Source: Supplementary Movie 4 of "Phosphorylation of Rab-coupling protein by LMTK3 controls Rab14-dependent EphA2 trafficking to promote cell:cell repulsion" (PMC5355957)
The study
The authors use cultured human cancer cells and a mouse pancreatic cancer model to ask how the movement of receptors through endosomes relates to cell:cell repulsion, cell scattering and metastasis. The receptor here is EphA2, a receptor tyrosine kinase of the Eph family; RCP (Rab-coupling protein) is a Rab GTPase effector involved in endosomal trafficking.

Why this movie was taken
It is the growth-factor-treated member of a pair; Supplementary Movie 3 shows the same markers without HGF (hepatocyte growth factor). H1299 human lung cancer cells were transfected with GFP-tagged EphA2 (green) and mCherry-RCP (red); yellow is where the two signals overlap. Imaging was about 24 h after transfection. Single panel, live confocal, label '+HGF'. The caption says HGF (10 ng/ml) was added 30 min before filming, with 2 s frame intervals over 2 min; the Methods say 15 min and 6 s intervals. The file has 20 frames, which fits 6 s over 2 min better, so the interval is unsure. No clock or scale bar is printed.

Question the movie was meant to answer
Where are EphA2 and RCP in an HGF-treated cell, how do they move, and how do their positions relate to each other?

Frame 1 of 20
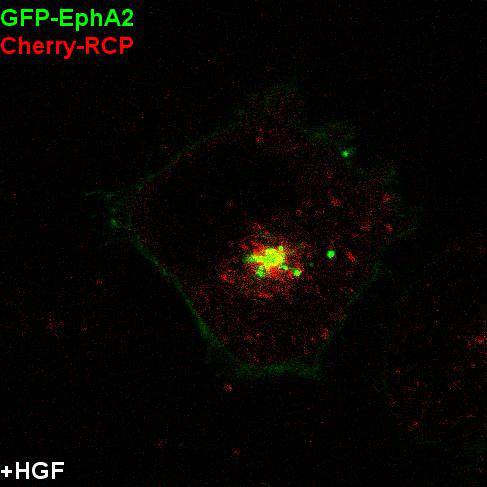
This H1299 cell keeps EphA2 in two main pools: a faint one along the plasma membrane, where the receptor can meet ephrins on neighbouring cells, and a far more concentrated one inside, next to the dark, signal-poor area that is probably the nucleus. Receptors like EphA2 are normally internalised into endosomes, then either degraded or returned to the surface. In other work, RCP binds Rab11-family GTPases on recycling endosomes and helps send cargo back to the membrane. HGF activates Met, a different receptor, so the experiment asks whether that signal changes how EphA2 and RCP share and move through this route.

RCP is densest around the same juxtanuclear cluster, and the two markers overlap strongly in its core, which fits a pericentriolar recycling compartment. Closely packed separate vesicles, or newly made EphA2 in the Golgi, could look similar at this resolution. RCP alone marks a surrounding halo and scattered puncta reaching the periphery. EphA2 also occupies compact spots with little RCP, one between the cluster and the cell edge and another near the margin; these may be endosomes at another stage, or lysosomes. HGF is already present, so this frame is not an untreated baseline, and it cannot show direction of transport.

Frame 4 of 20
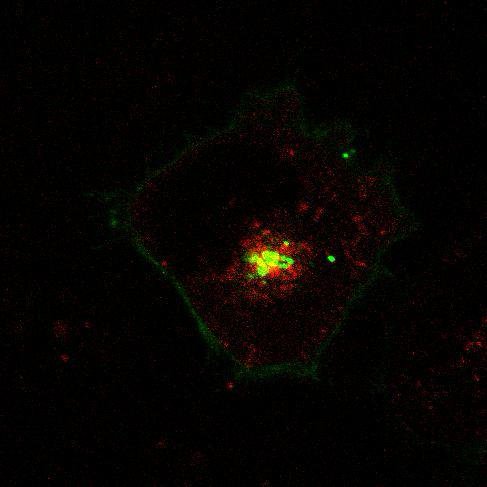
The EphA2-rich compartment beside the nucleus remodels within seconds (about 18 s at 6 s per frame, 6 s at 2 s), while its overall position holds. An EphA2 spot on its outer flank, joined to the core by a thin bridge in the intervening frames, is no longer separate by frame 4; an elongated, ring-like element now sits closer in. The spot was probably drawn back along a tubule or fused, though it could have left the focal plane. The core now resolves into lobes and partial rings, favouring clustered vesicles or tubules over one solid compartment, with EphA2 perhaps in their limiting membranes. RCP still overlaps this core.

The outlying EphA2 spots behave differently: the one between cluster and edge shifts only slightly, the marginal one barely moves, and both stay RCP-poor. RCP puncta toward the periphery rearrange too much between frames to track individually, as fast-moving carriers might. Surface EphA2 is unchanged, so no net delivery is evident.

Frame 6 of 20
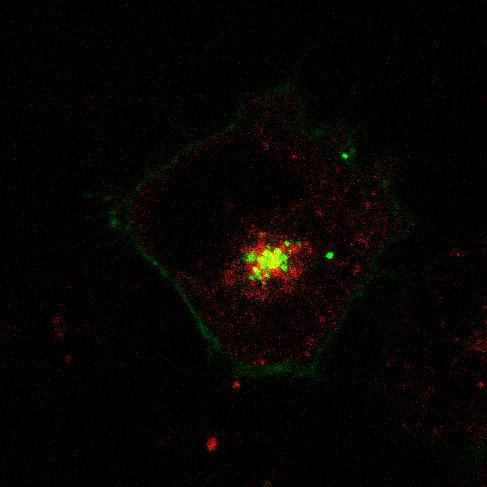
The juxtanuclear compartment keeps rearranging its membranes without dispersing. The elongated, ring-like EphA2 element on its outer flank folds back by frame 5, leaving two short knobs that merge into a broader, lobed core by frame 6, where EphA2 and RCP overlap most. The core is not tighter than at frame 4, so the element was taken in without drawing the whole cluster together. Small EphA2-rich knobs with less RCP fringe this core, most clearly on the side away from the nucleus. They suggest that the cluster contains neighbouring vesicles or subdomains with different amounts of RCP, perhaps exchanging membrane by tubulation, docking or fusion. Tilting of one ring through the focal plane could produce some of this change, and fission or fusion cannot be told apart here.

The RCP-poor EphA2 spot between cluster and cell edge moves only a fraction of its distance to the cluster, and the marginal spot stays put, so neither shows long-range transport. RCP still forms a halo around the core, while its peripheral puncta keep changing. EphA2 at the plasma membrane shows no clear gain, so local remodelling has not yet become visible delivery to the surface.

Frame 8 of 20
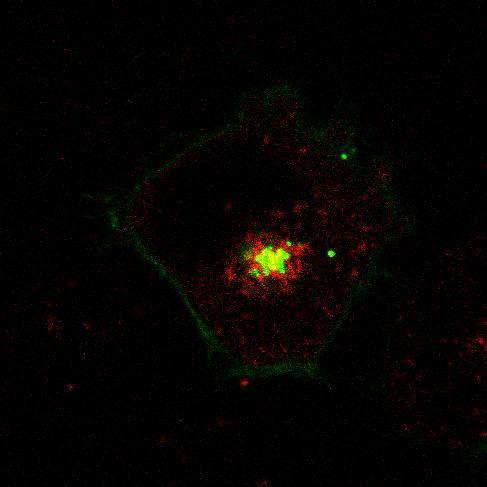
The juxtanuclear compartment draws its EphA2 into fewer, more continuous lobes, while RCP stays around them as a halo. Knobs on the side away from the nucleus, still distinct in frame 7, are mostly gone or joined to the core by frame 8, and another on a lateral flank dims across both steps. Docking or fusion of small endosomes with larger neighbours would explain this, but vesicles tilting or leaving the focal plane would too. One EphA2 knob facing the nucleus persists, so consolidation is incomplete. RCP looks clumpier around the core, perhaps as separate RCP-bearing vesicles or tubules carrying little EphA2.

The RCP-poor EphA2 spot between cluster and edge holds its position in frame 7, then shifts less than its own width outward, which suggests local jiggling or tethering rather than directed transport. The marginal spot hardly moves. Surface EphA2 shows no clear gain, and no EphA2 carrier can be followed from the core to the membrane.

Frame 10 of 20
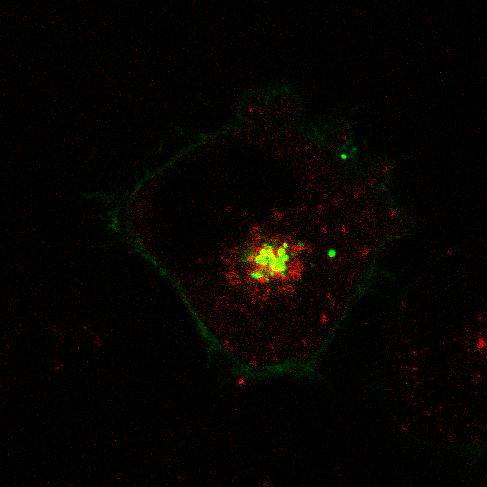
The juxtanuclear compartment loosens again, so the consolidation I described at frame 8 looks like one phase of continual rearrangement rather than progressive fusion. By frame 10 the EphA2-rich core is divided into lobes with RCP-rich gaps, and a knob on its flank away from the nucleus, faint in frame 8, brightens in frame 9 and remains distinct. This fits endosomes or tubules that stay packed together while shifting against one another; budding, or membrane returning to the focal plane, could look the same. The small EphA2 knob facing the nucleus persists throughout.

RCP marks a compact punctum near the lateral cell margin in both frames 9 and 10, with little detectable EphA2. It may be a briefly stationary endosome carrying other cargo, or too little EphA2 to detect; its origin cannot be traced. The two isolated EphA2 spots remain RCP-poor and nearly fixed, and surface EphA2 shows no clear gain.

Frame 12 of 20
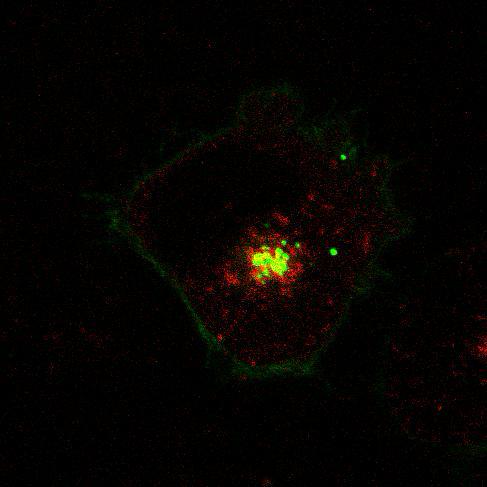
The juxtanuclear compartment keeps several small EphA2-bearing elements apart from its main mass, on the side facing the nucleus and the lateral margin, and most are old rather than newly budded. The knob facing the nucleus, which touched the core in frames 9 and 10, is separated again by a narrow gap in frames 11 and 12, as it was through most of the earlier frames. Its neighbour toward the isolated spot has been a dim spot in nearly the same place since the early frames, and only brightens and sharpens at frame 12. A small vesicle drifting into focus would explain that as well as EphA2 loading. A third, dimmer element appears closer to the nucleus in these two frames and is the only new one; it could be a carrier leaving the core or a vesicle entering focus. RCP on the first two barely exceeds the halo around them, and the third has none detectable. Meanwhile the knob away from the nucleus dims and breaks up, so the core is redistributing membrane rather than simply losing it.

RCP's lateral punctum fades, supporting only a brief stay, while an elongated RCP patch persists elsewhere along that margin without obvious EphA2. The isolated EphA2 spots barely move, and none of the small elements reaches the surface.

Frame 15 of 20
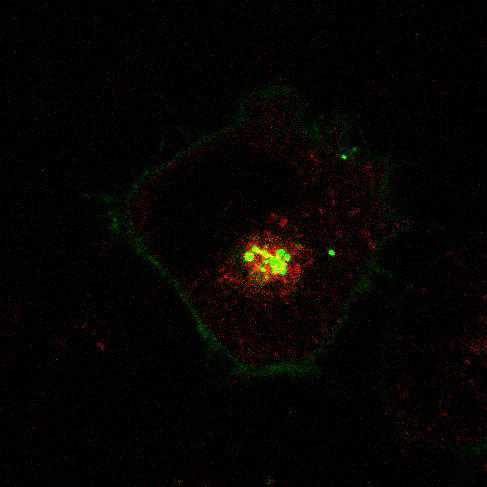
The juxtanuclear compartment splits its EphA2 into rounded lobes and then links them again, while the small elements around it have different fates. By frame 14 a rounded lobe stands out on the side opposite the isolated spot. By frame 15 an elongated EphA2- and RCP-bearing element spans from beside it to the main mass, perhaps a tubule or a row of vesicles. The ragged knob away from the nucleus breaks down to small spots.

Of the satellites, the one closest to the nucleus brightens in frame 13 and lies more than its own width further along the nuclear side, if it is the same vesicle, then fades to no more than a trace. The nucleus-facing knob, followed since the start, is no longer distinct by frame 14 and has probably rejoined the core or left focus. Its neighbour toward the isolated spot dims but holds its place, so it is a lasting vesicle rather than a departing carrier. None is seen reaching the surface, which argues against sustained outward export from these sites.

RCP's lateral patch becomes a compact punctum at frame 14, then weakens, still without clear EphA2. The isolated EphA2 spots stay nearly fixed and RCP-poor.

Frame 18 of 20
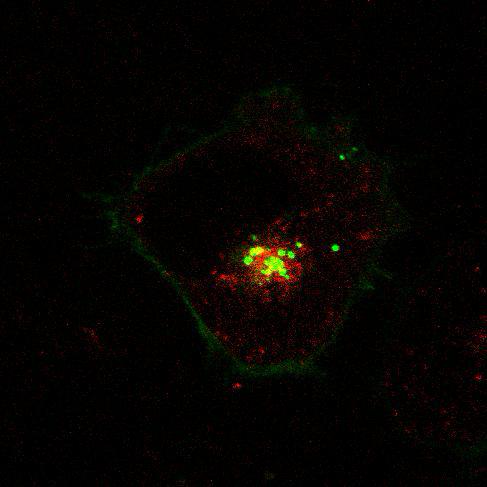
The juxtanuclear compartment comes apart into discrete EphA2-bearing bodies, the clearest sign yet that it is a cluster of endosomes rather than one continuous organelle. The elongated link seen at frame 15 is broken by frame 16, leaving a rounded body with relatively little RCP beside an elongated one where EphA2 and RCP overlap strongly. Tubule scission or vesicles sliding apart could both do this. On the side facing the isolated spot, two lobes become rounder and stand apart from the main mass by frame 18, and the mass sends out a short extension away from the nucleus. RCP differs from body to body: the rounded outer ones hold little more than the membranes around them, while the elongated body and the gap between it and the main mass are the richest. Across the cluster RCP is still higher over EphA2 bodies than between them, so it has not separated from EphA2 as a whole.

Two small EphA2 satellites, one toward the nucleus and one toward the isolated spot, sharpen, dim and sharpen again, as expected if they drift through focus. The latter is the long-lived vesicle followed earlier, and it overlaps some RCP at frame 18. Neither travels outward. The isolated spot makes an excursion of about its own width by frame 17 without leaving the area. RCP holds a patch near the lateral margin from frame 16 and gains a punctum near the opposite margin at frame 18, both without obvious EphA2. Surface EphA2 shows no clear gain.

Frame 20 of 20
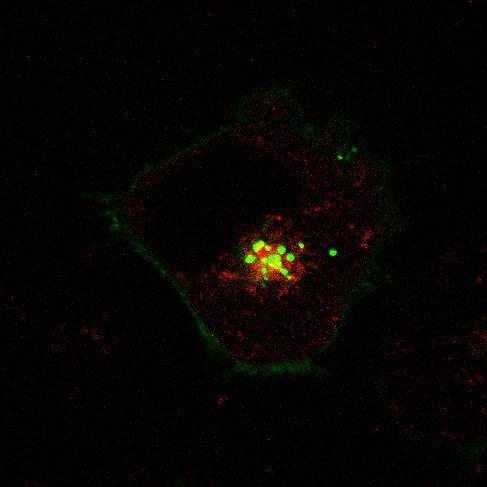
The juxtanuclear compartment ends the movie as a rosette of separate EphA2-bearing bodies, supporting clustered endosomes over one continuous organelle. The elongated body at frame 18 becomes a larger rounded body with a small neighbour by frame 19, and both persist, as expected if a tubule retracted or divided, or if overlapping vesicles separated. The extension pointing away from the nucleus rounds into a nearly separate body with a small bead at frame 19, then looks like a beaded chain joined to the central mass at frame 20. That could be a tubule that pinches and stretches, or a row of vesicles. RCP occupies several spaces between bodies and still overlaps the central mass.

The satellite toward the nucleus fades; the one toward the isolated spot persists and still overlaps RCP. The isolated spot returns inward, cancelling most of its earlier excursion, and is still RCP-poor. The marginal EphA2 spot dims while its fainter neighbour holds, and the two now lie about twice as far apart as in the early frames. RCP's punctum near the far margin lasts through frame 19 and is gone at frame 20.

Across the movie, EphA2 and RCP share a dynamic perinuclear hub, while most peripheral RCP carries no detectable EphA2. Surface EphA2 shows no clear gain, so recycling is plausible but not observed, and one treated cell cannot show what HGF changed.

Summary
This cell divides EphA2 between a faint plasma membrane pool and a bright cluster beside the probable nucleus, where RCP is also densest. In Cos-7 cells, EphA2 without ligand cycles through a Rab11-positive pericentriolar recycling endosome, while ephrin-bound EphA2 is sent on to late endosomes and lysosomes (PMC4560775). RCP binds Rab11 and can also bind Rab14 (PMC5739595), though no compartment marker identifies the cluster here.

The cluster stays in place but rearranges throughout. Times are given for 6 s frames, with 2 s frames in brackets. It is drawn together most tightly around frame 8, 42 s (14 s), loosens by frame 10, 54 s (18 s), and is joined by a link at frame 15, 84 s (28 s). It then spreads, and by frame 20, 114 s (38 s), it has become a rosette of separate EphA2 bodies. Fusion, fission, tubulation and sliding vesicles could all contribute, and one focal plane cannot separate them. A small satellite beside the cluster keeps its place almost from start to end while its brightness changes. Two outlying EphA2 spots stay almost fixed, most peripheral RCP puncta change too fast to track, and surface EphA2 shows no clear gain.

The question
The movie answers partly. It is clear on location: EphA2 lies at the membrane, in a juxtanuclear cluster and in a few isolated spots, while RCP occupies the cluster, its halo and peripheral puncta (frames 1, 10, 20). Overlap is strongest in the cluster's core, several rounded bodies have relatively little RCP by frames 18 to 20, and the isolated spots are RCP-poor throughout. Movement is mainly local remodelling (frames 4, 12, 15, 18, 20). No EphA2 carrier was followed to the surface, so recycling is neither shown nor excluded. The movie is also short for this: at the export rate measured in Cos-7 cells (about 0.002 per second, PMC4560775), only some 8 to 21% of the pool would leave over 38 to 114 s.

The untreated cell in Movie 3 looks different. Its EphA2 sits in separate, more mobile vesicles in and beside a compact RCP cluster. At one brightness cut-off, about 31 to 53% of its perinuclear EphA2 area also holds RCP, against 90 to 97% here. This fits HGF bringing EphA2 into the RCP compartment, but one cell each, with unknown expression and display settings, cannot establish it.

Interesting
1. RCP is shared unevenly among the EphA2 bodies of the final rosette (frames 16 to 20). Rounded outer bodies hold little more RCP than the membranes around them, while an elongated body and a gap beside it are rich. EphA2 may be sorting into domains with less RCP, or crowded endosomes may simply have separated. I am fairly sure of the unevenness but unsure of the cause. Overall RCP signal does not fall, so bleaching is an unlikely explanation, but focus could contribute. Fast z-stacks with Rab11, Rab14, Rab7 and Golgi markers would test it.

2. The isolated EphA2 spot between cluster and edge stays RCP-poor and never leaves its area; its largest excursion is about twice its own width. It may be a tethered late endosome or lysosome. I am confident that it is confined, but its identity is a guess. LAMP1 or loaded dextran, with pulse-labelled surface EphA2, would test it.

3. The marginal EphA2 spot has a dim neighbour, and over the movie the pair moves to about twice its early spacing while the brighter one fades. This could be a lasting site of endocytosis, a membrane structure coming apart, or drifting focus. I am sure of the separation but not of its meaning. TIRF imaging of pH-sensitive EphA2 with clathrin would distinguish surface from internal receptor.

